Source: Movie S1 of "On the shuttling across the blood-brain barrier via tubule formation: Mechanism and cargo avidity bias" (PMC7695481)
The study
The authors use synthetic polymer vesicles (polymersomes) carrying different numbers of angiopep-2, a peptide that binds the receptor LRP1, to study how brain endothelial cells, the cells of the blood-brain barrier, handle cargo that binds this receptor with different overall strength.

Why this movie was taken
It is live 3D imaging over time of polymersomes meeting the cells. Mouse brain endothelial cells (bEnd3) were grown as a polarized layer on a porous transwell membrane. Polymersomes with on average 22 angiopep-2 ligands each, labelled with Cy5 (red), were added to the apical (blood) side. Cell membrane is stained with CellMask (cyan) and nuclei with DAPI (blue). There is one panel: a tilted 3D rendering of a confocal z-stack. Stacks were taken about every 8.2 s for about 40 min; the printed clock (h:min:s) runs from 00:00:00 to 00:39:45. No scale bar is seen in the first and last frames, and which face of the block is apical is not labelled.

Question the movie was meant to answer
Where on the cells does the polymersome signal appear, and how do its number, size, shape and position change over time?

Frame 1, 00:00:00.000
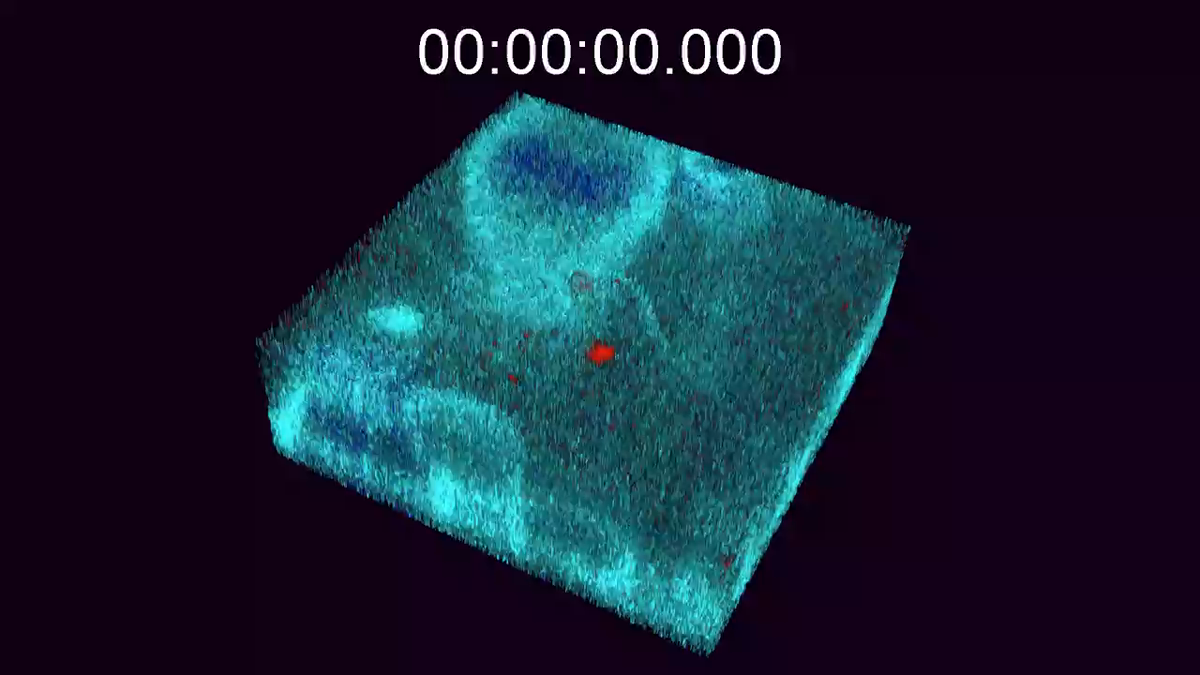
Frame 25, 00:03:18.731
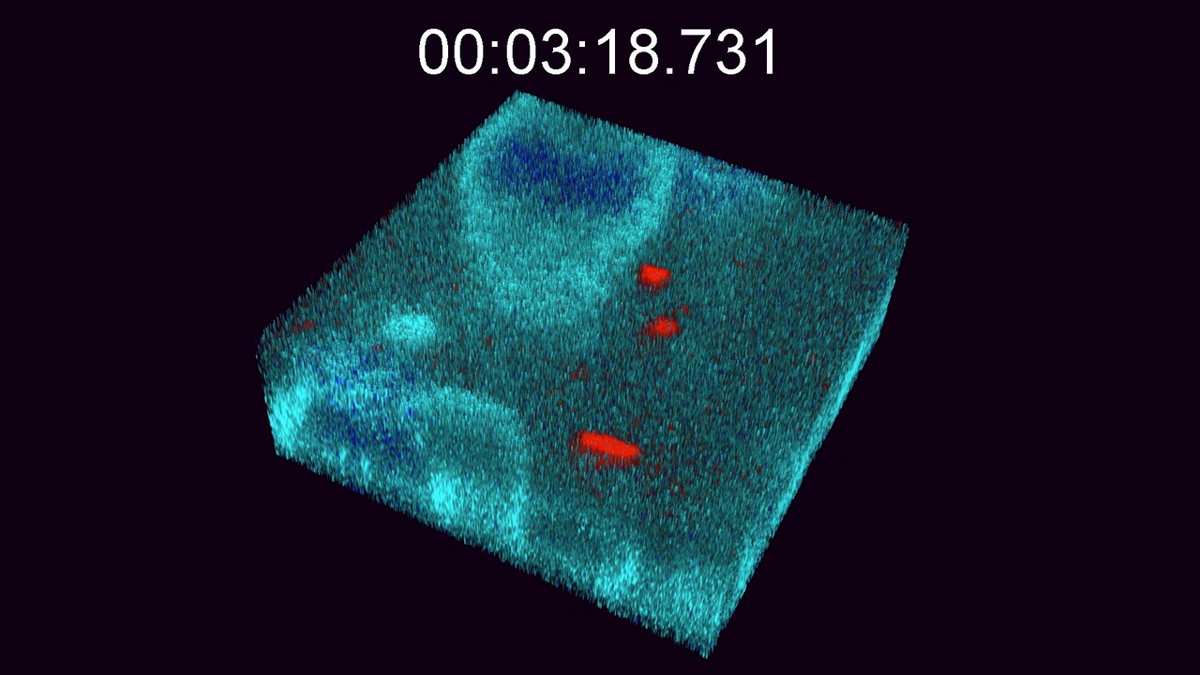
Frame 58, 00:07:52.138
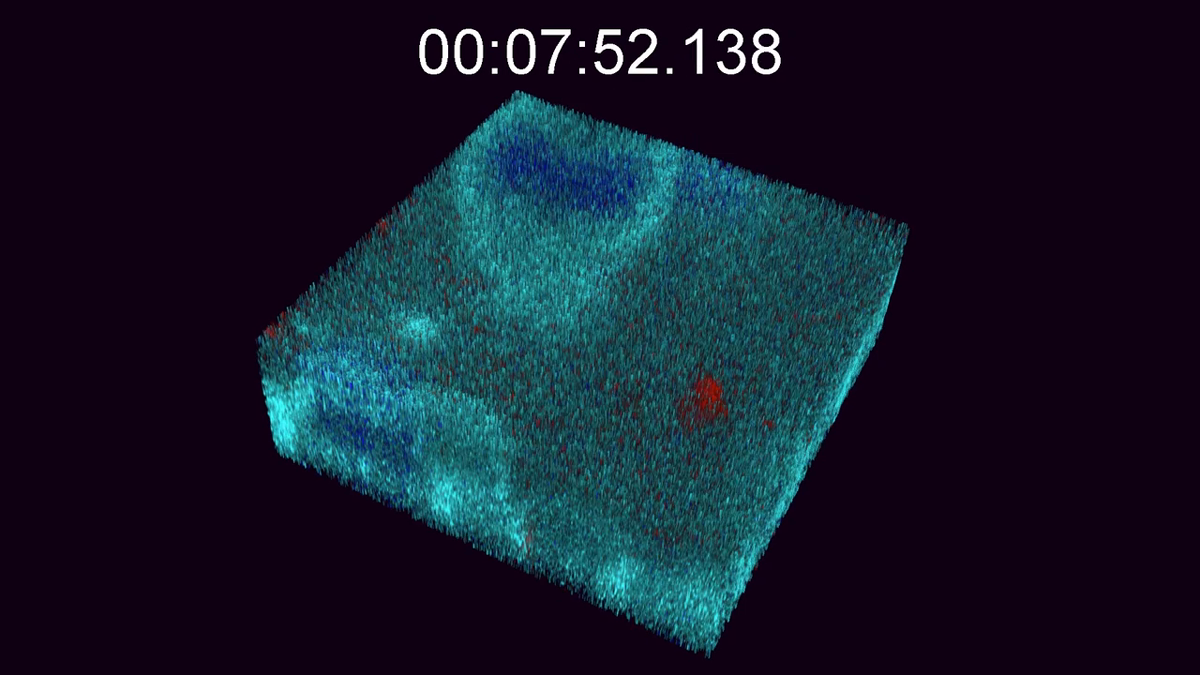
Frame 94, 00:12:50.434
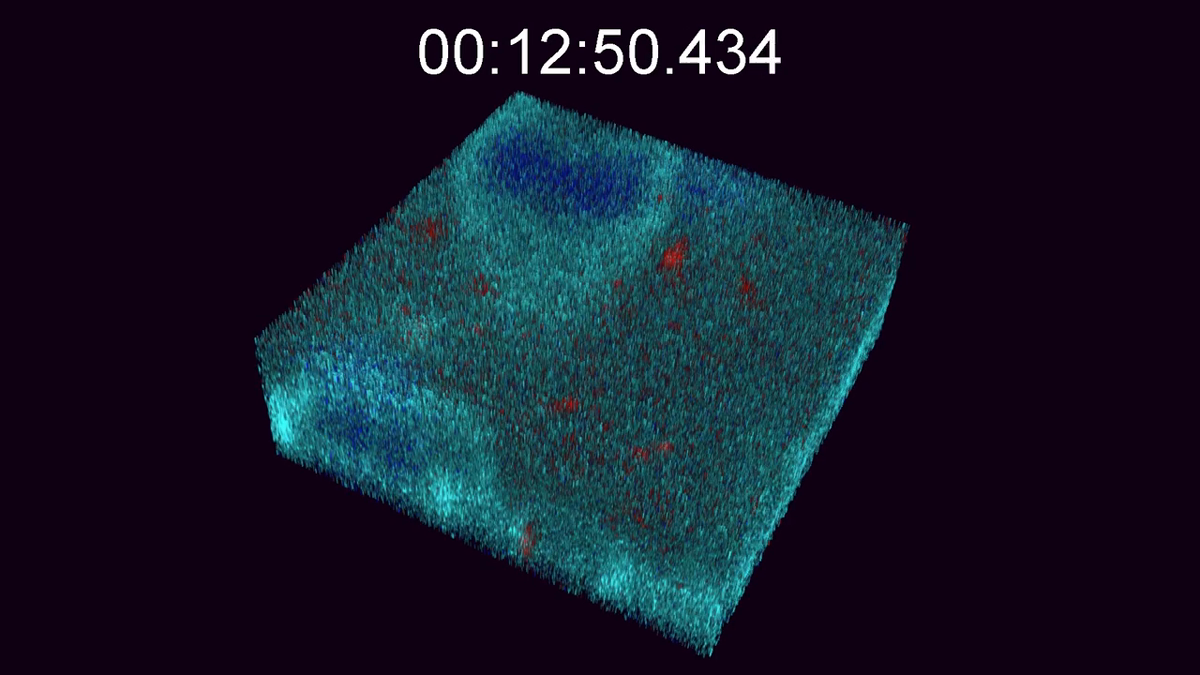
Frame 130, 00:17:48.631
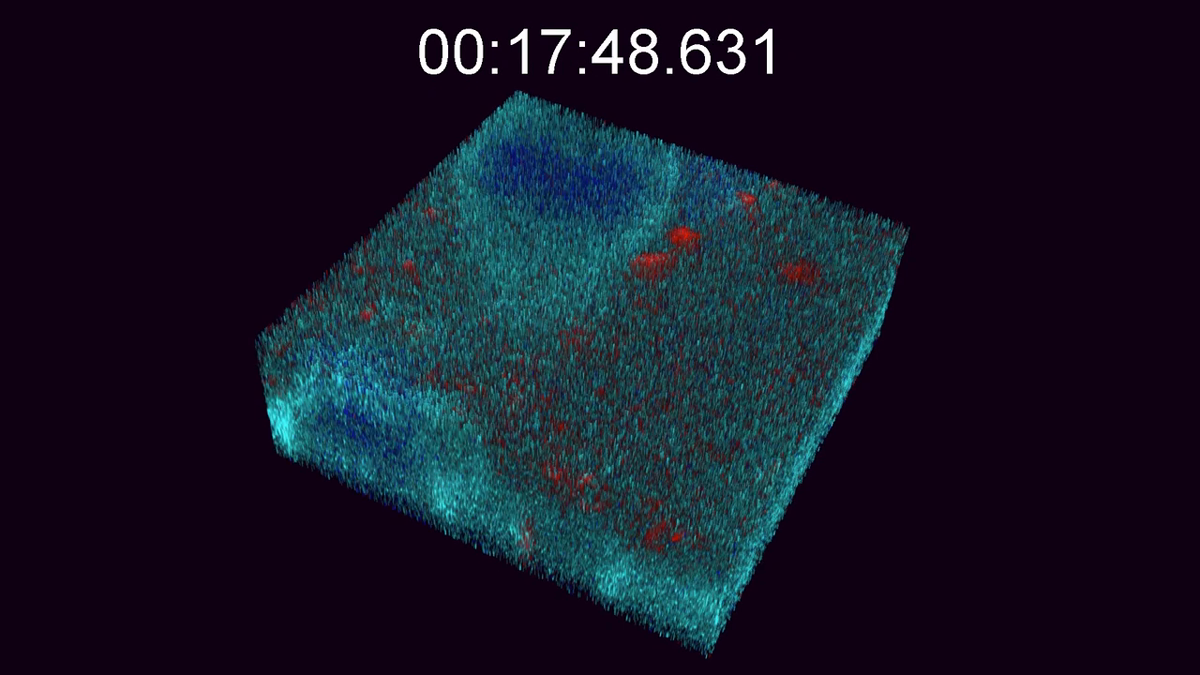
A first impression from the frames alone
Largest elongated Cy5 body moves like a free Brownian rod, not a cell-anchored tubule. Seen: one bright body can be followed for about 11 min. It turns through large angles between stacks and alternates between rod, compact and diffuse forms, while the cell outlines hold still. On the scale borrowed from Movie S2 it is about 4-6 µm long and moves about 3 µm per stack. Established physics with assumed values: a 5 x 1 µm rod in water-like medium at 37 °C should diffuse roughly 3 µm (two-dimensional rms) and turn by tens of degrees in 8.2 s, so both speed and tumbling match free diffusion without a motor. Inference: the body is a suspended polymersome aggregate or possibly a tubular polymer assembly, since block copolymers can form tubes. This matters because elongated Cy5 shapes in this preparation could be mistaken for cargo-filled membrane tubules. Caution: a compact body moving during an 8 s stack could also be smeared into a rod.

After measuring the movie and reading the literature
One bright "tubule" drifts randomly for minutes
One bright red clump in this movie wanders randomly for about nine minutes between two cell bodies, more like a loose clump than a tubule fixed to a cell, but the movie cannot show whether it is rod-shaped, what it is made of, or whether it lies outside the cells.

The authors use Movie S1 to argue that polymersomes cluster on brain endothelial cells, form tubules and cross in about two minutes. The first reader noticed that the largest early body seems to float freely. I checked that one body.

What cannot be settled comes first. No cell-free or ligand-free movie exists, the file is a rendering without true depth, and red hides the membrane stain. Whether the body lies outside a cell is therefore untested. Its rod shape is also unproven: a simulated compact sphere diffusing while the stack is scanned gives the same aspect ratios, the apparent axis has no memory between stacks, and neither sphere nor rod model reproduces the observed directions.

What is seen: one body, frames 15-82, steps about 1.6 µm at random per 8.3 s, with D about 0.05-0.075 µm²/s on an approximate scale. Exponent and net displacement fall inside simulated random walks. The nucleus moves by 1.1 px or less, and a stationary red streak jitters by 5.9 px against 27 px. A random, unanchored walk is well supported for this body.

Its nine-minute identity is softer. A tolerant linker joins it with 2 ambiguous links of 81, but a strict one breaks it into 5 segments, none above about 180 s. Shuffled frames yield at most 8 linked stacks, so the segments are real.

Is it suspended? Polymersomes were added at 1 mg/ml with no wash mentioned, and Fig. S9c shows signal in the fluid above the cells. Against this, D is 3-6 times below free values, and Fig. S3e, read by its ticks, shows a stock near 70-150 nm without micrometre aggregates. A suspended or loosely settled cluster is my best reading at about 50%; a cluster roaming on a cell surface, which the paper mentions, is next at about 27%.

For the source paper, the narrow consequence is that one bright body does not behave like a tubule fixed at one spot, and may have been counted more than once in Fig. 5B (inference). This says nothing against crossing itself: Figs S6 and S9 show inhibitor effects and signal beneath the cells. Movie S2 shows mobile bodies too but is too crowded to test.

Random walks of clusters are ordinary physics. The value is a caution about shape and event counts, to be settled with raw stacks and the same suspension over a bare membrane.

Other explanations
1) Weakly attached cluster roaming on a cell surface (paper: 'tubules roam on the cellular surface for several seconds'): about 27%. For: slower than free diffusion, stays in the block, clustering on cells needs no aggregated stock. Against: joined track about 555 s against a 110 s mean; but gap-free segments (at most about 180 s) fit the paper's own range.
2) Several successive events joined into one track: about 13%. For: 5 strict segments. Against: few rival objects, each segment starts near where the last ended, shuffle tests.
3) Membrane-bound tubule inside a cell: about 10%. Against: no fixed end, no directed run, no motion along the long axis (cos2 0.06-0.12, SEM 0.09). For: red hides cyan in the render, so a membrane around it cannot be excluded.
4) Shape only, smear during the stack: a simulated compact sphere matches the aspect distribution (1.2-1.7-2.4 against 1.3-1.7-2.25). Against: sphere predicts about 80% vertical axes, observed 21%; the rod model also fails (59-67%), so the model is imperfect; aspect does not follow step size (r -0.01). Shape is undetermined.

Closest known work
Nearest opened: PMC7695481 (source): same body type, roaming and linear early MSD described; it reads bodies as cell-bound transcytotic tubules. Left as new: one of these bodies moves as a random walk in the lane between cells for longer than the paper's event times if its segments are joined. 
PMC7665645 (opened, passages): related PMPC-PDPA copolymer forms spheres and tubes; different copolymer, and Fig. S3f here shows spheres, so a polymer-tube origin is not supported. PMC8882007 (opened) and PMC7765129 (opened): same group's follow-up and review; no free-aggregate test in passages read. Abstract only: PMC4897710 (sorting polymersomes by shape), PMC8076158 (anisotropic colloid diffusion), PMC5638882 (rod cargo rotation in cells), PMC9035719 (3D cargo tracking).

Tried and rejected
Rotation as proof of a rod: rejected (no axis memory; compact sphere matches aspect). Smear as full account: not decisive. Stage drift: rejected (at most 1.1 px). Directed transport: net displacement within Brownian range. Fig. 5A 92 s panel match: not found. First streak jitter (14.6 px) was background-dominated; remeasured 5.9 px. Fig. S3 read at face value suggests micrometre particles; rejected after zooming, because labels and ticks are misaligned and the instrument-range data span fits the ticks. Strict linking breaks the long track and is reported as counter-evidence. Generalising from short tracks: not claimed. Movie S2 diffusion constant: not quoted.

